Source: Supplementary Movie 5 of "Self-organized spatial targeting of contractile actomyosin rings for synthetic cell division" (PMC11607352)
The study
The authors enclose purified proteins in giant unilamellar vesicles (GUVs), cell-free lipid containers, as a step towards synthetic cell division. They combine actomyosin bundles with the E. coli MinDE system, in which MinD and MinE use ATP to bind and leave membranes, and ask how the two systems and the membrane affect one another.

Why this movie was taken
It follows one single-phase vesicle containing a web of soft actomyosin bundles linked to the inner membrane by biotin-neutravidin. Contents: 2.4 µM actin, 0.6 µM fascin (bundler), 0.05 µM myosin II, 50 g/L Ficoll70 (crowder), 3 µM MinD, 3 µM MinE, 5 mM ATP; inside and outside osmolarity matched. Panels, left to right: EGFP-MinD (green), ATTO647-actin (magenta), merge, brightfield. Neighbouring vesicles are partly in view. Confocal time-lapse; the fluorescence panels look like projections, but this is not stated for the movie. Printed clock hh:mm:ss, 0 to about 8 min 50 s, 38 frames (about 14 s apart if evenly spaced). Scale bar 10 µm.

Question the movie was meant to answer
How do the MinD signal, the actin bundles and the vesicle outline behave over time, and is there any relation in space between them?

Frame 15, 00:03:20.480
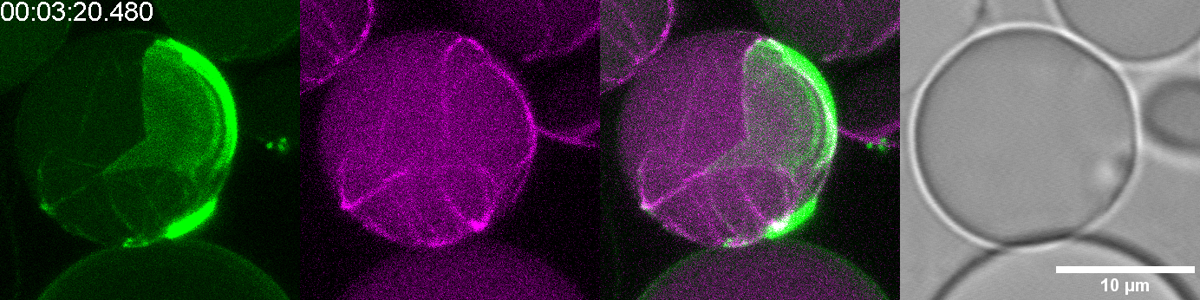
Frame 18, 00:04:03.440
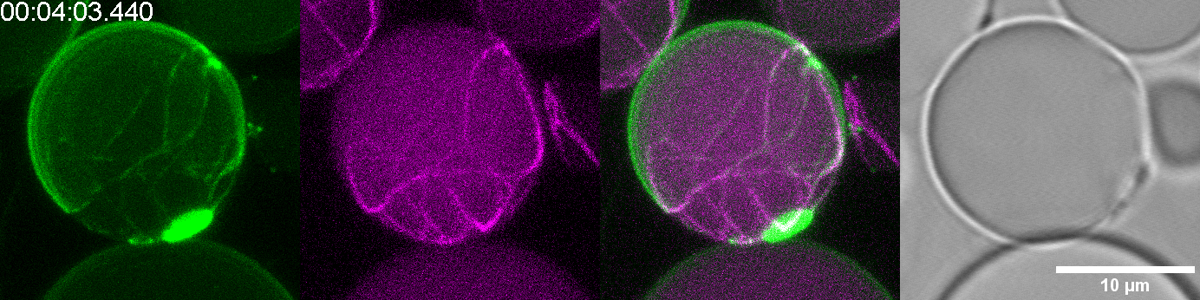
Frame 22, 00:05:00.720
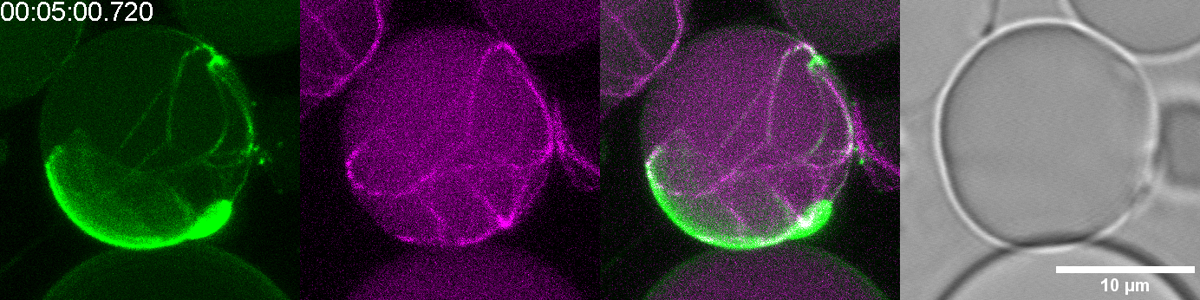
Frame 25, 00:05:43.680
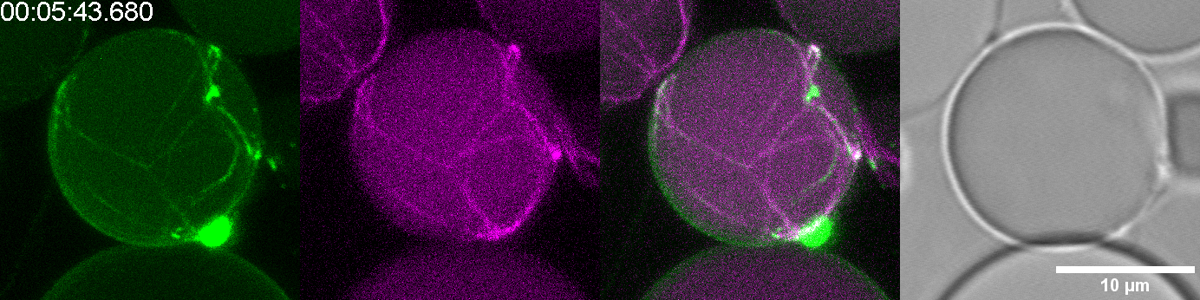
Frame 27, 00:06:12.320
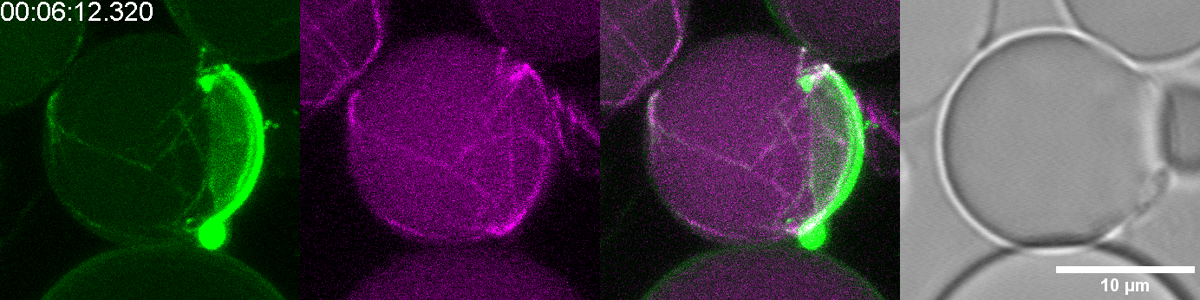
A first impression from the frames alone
A MinD-bright cap stops cycling and stays bright while the rest of the membrane cycles. Seen: the cap forms at 2:51, continuous with the edge bands, separates from them by 3:20, and stays very bright to 8:49 while MinD leaves and rebinds the membrane beside it several times. Established: MinE must reach membrane-bound MinD to release it. Inference: the cap is a bleb or membrane stack that is poorly connected to the lumen, too small to cycle, or depleted of MinE, so it holds MinD in the bound state. The display looks saturated, so partial oscillations or exchange could be hidden.

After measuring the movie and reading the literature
One MinD patch stays bright and becomes a bud
In one lipid vesicle where bacterial MinD protein keeps binding and leaving the membrane, one small patch stays bright with MinD for the remaining six minutes of the movie, first as a flat patch and then as a bud about 2 µm wide; why it does so is untested.

What could not be tested comes first: MinE and lipid are not labelled, nothing was bleached, and the movie is clipped at the cap. The cause is therefore open.

Seen. MinD normally leaves the membrane when MinE reaches it, so a loaded region should darken as the cycle moves on. In this vesicle the lower-left rim rises and falls three times after 2:51. One patch, formed at the edge of a retreating MinD domain beside an actin junction, does not visibly darken: its core is at or near the display ceiling in 26 of 26 frames. Low-gain middle-plane images in the paper show it bright at 6 of 6 times from 5 to 7.2 min. Its clipped area varies somewhat in the flat stage, so partial modulation remains possible.

The object changes shape. It is a flat lens 4-5 µm long until 5:00, crumples at 5:15 and is then a 2 µm sphere outside the outline, low in actin.

Order matters for the cause. The rim beside the patch is dark from about 3:34, roughly 1.7 min before rounding, so no visible neck was present when the patch first outlasted its neighbours. But the flat stage lasts only about as long as MinD stays on the upper-right rim, about 2.1 min. What clearly exceeds a normal stay is the 6 min total. I therefore favour, at about 50%, a patch that left the cycle before budding, and keep a poorly connected pocket or bud at about 30%.

Movie 6 gives partial support. One compact MinD body, first joined to the rim by a thread, persists about 14 min, but without a flat stage seen. A second event starts as a MinD strip that grows, with no extra actin, and collapses in one frame (83k to 92k), but then drops to 58k and is followed for only two frames; another strip fades. The full sequence is thus 1 of 3 events. Movie 3 shows no such body, and Movie 7 is ambiguous.

The source paper reports the bud, shows its formation in Fig. 3a and Supplementary Fig. 5c, and says it is not reabsorbed, linking it to lower membrane tension. What I did not find there, or in the papers searched, is the point that its MinD stays while the rest cycles. Deciding tests: unclipped stacks, labelled MinE, a membrane dye, and bleaching before and after rounding.

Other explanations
(1) Poorly connected pocket or bud: MinD is trapped with too little MinE or ATP, from the flat stage or only after the neck forms; about 30%. For: it sits by an actin junction and the neighbouring vesicle; the flat stage alone could be an ordinary long stay, with true retention beginning at the bud. Against: the middle-plane section at 5 min is a single thin line. A pocket below optical resolution is not excluded. Small bud size belongs here as a reason for later persistence.
(2) Folded or stacked membrane cycling normally per layer but always bright; about 10%. For: untidy membrane in brightfield at the right edge in f1-9. Against: layers open to the lumen should darken; no separate bright cap before f12.
(3) MinD aggregate without membrane; about 8%. For: static bright spots in Movie 7. Against: it arises from bound rim and rounds up outside the outline. No membrane dye, so not excluded.
(4) Display clipping alone; about 2%, because the low-gain middle-plane images show it too.

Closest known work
Nearest, opened: PMC11607352 (source). Same vesicle, same bud, continued MinD brightness visible in Supplementary Fig. 5c. Left as new: noticing that its MinD stays while the rim cycles, the earlier flat stage, and a similar persistent body in Movie 6.
PMC7986748 (opened by keyword): Min oscillations drive budding of flat vesicles on supports; passages read do not describe a bud keeping MinD while its surroundings cycle.
PMC6823393 (opened by keyword): Min-driven oscillatory liposome deformation; passages returned had no retained patch.
PMC6667215 and PMC5217063 (abstracts only): size and surface-to-volume control of Min waves in whole compartments; relevant to why a small bud would not cycle.

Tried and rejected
Vesicle circle fits hit their bounds; not used. Absolute cap intensity: impossible, clipped in green and merge, which share one scale. Edge halo and profile as intensity measures: vary between frames with neighbouring rim light, so they cannot exclude modulation. Actin-filled bud: rejected on low magenta. My first version said that the Movie 6 strip repeats the whole sequence and that the flat stage alone proves loss of cycling; both withdrawn on the counts and stay times above. Movie 6 spot as a strict control: the ring just around it changes little (variation 11%), and only the distant rim cycles strongly (sector means 9-78), so it is weaker support. The spot also grew (106 to 364 px, f9-17) and later shrank to about 220. Literature: six searches by title and abstract, two related papers by keyword; a description elsewhere could be missed.

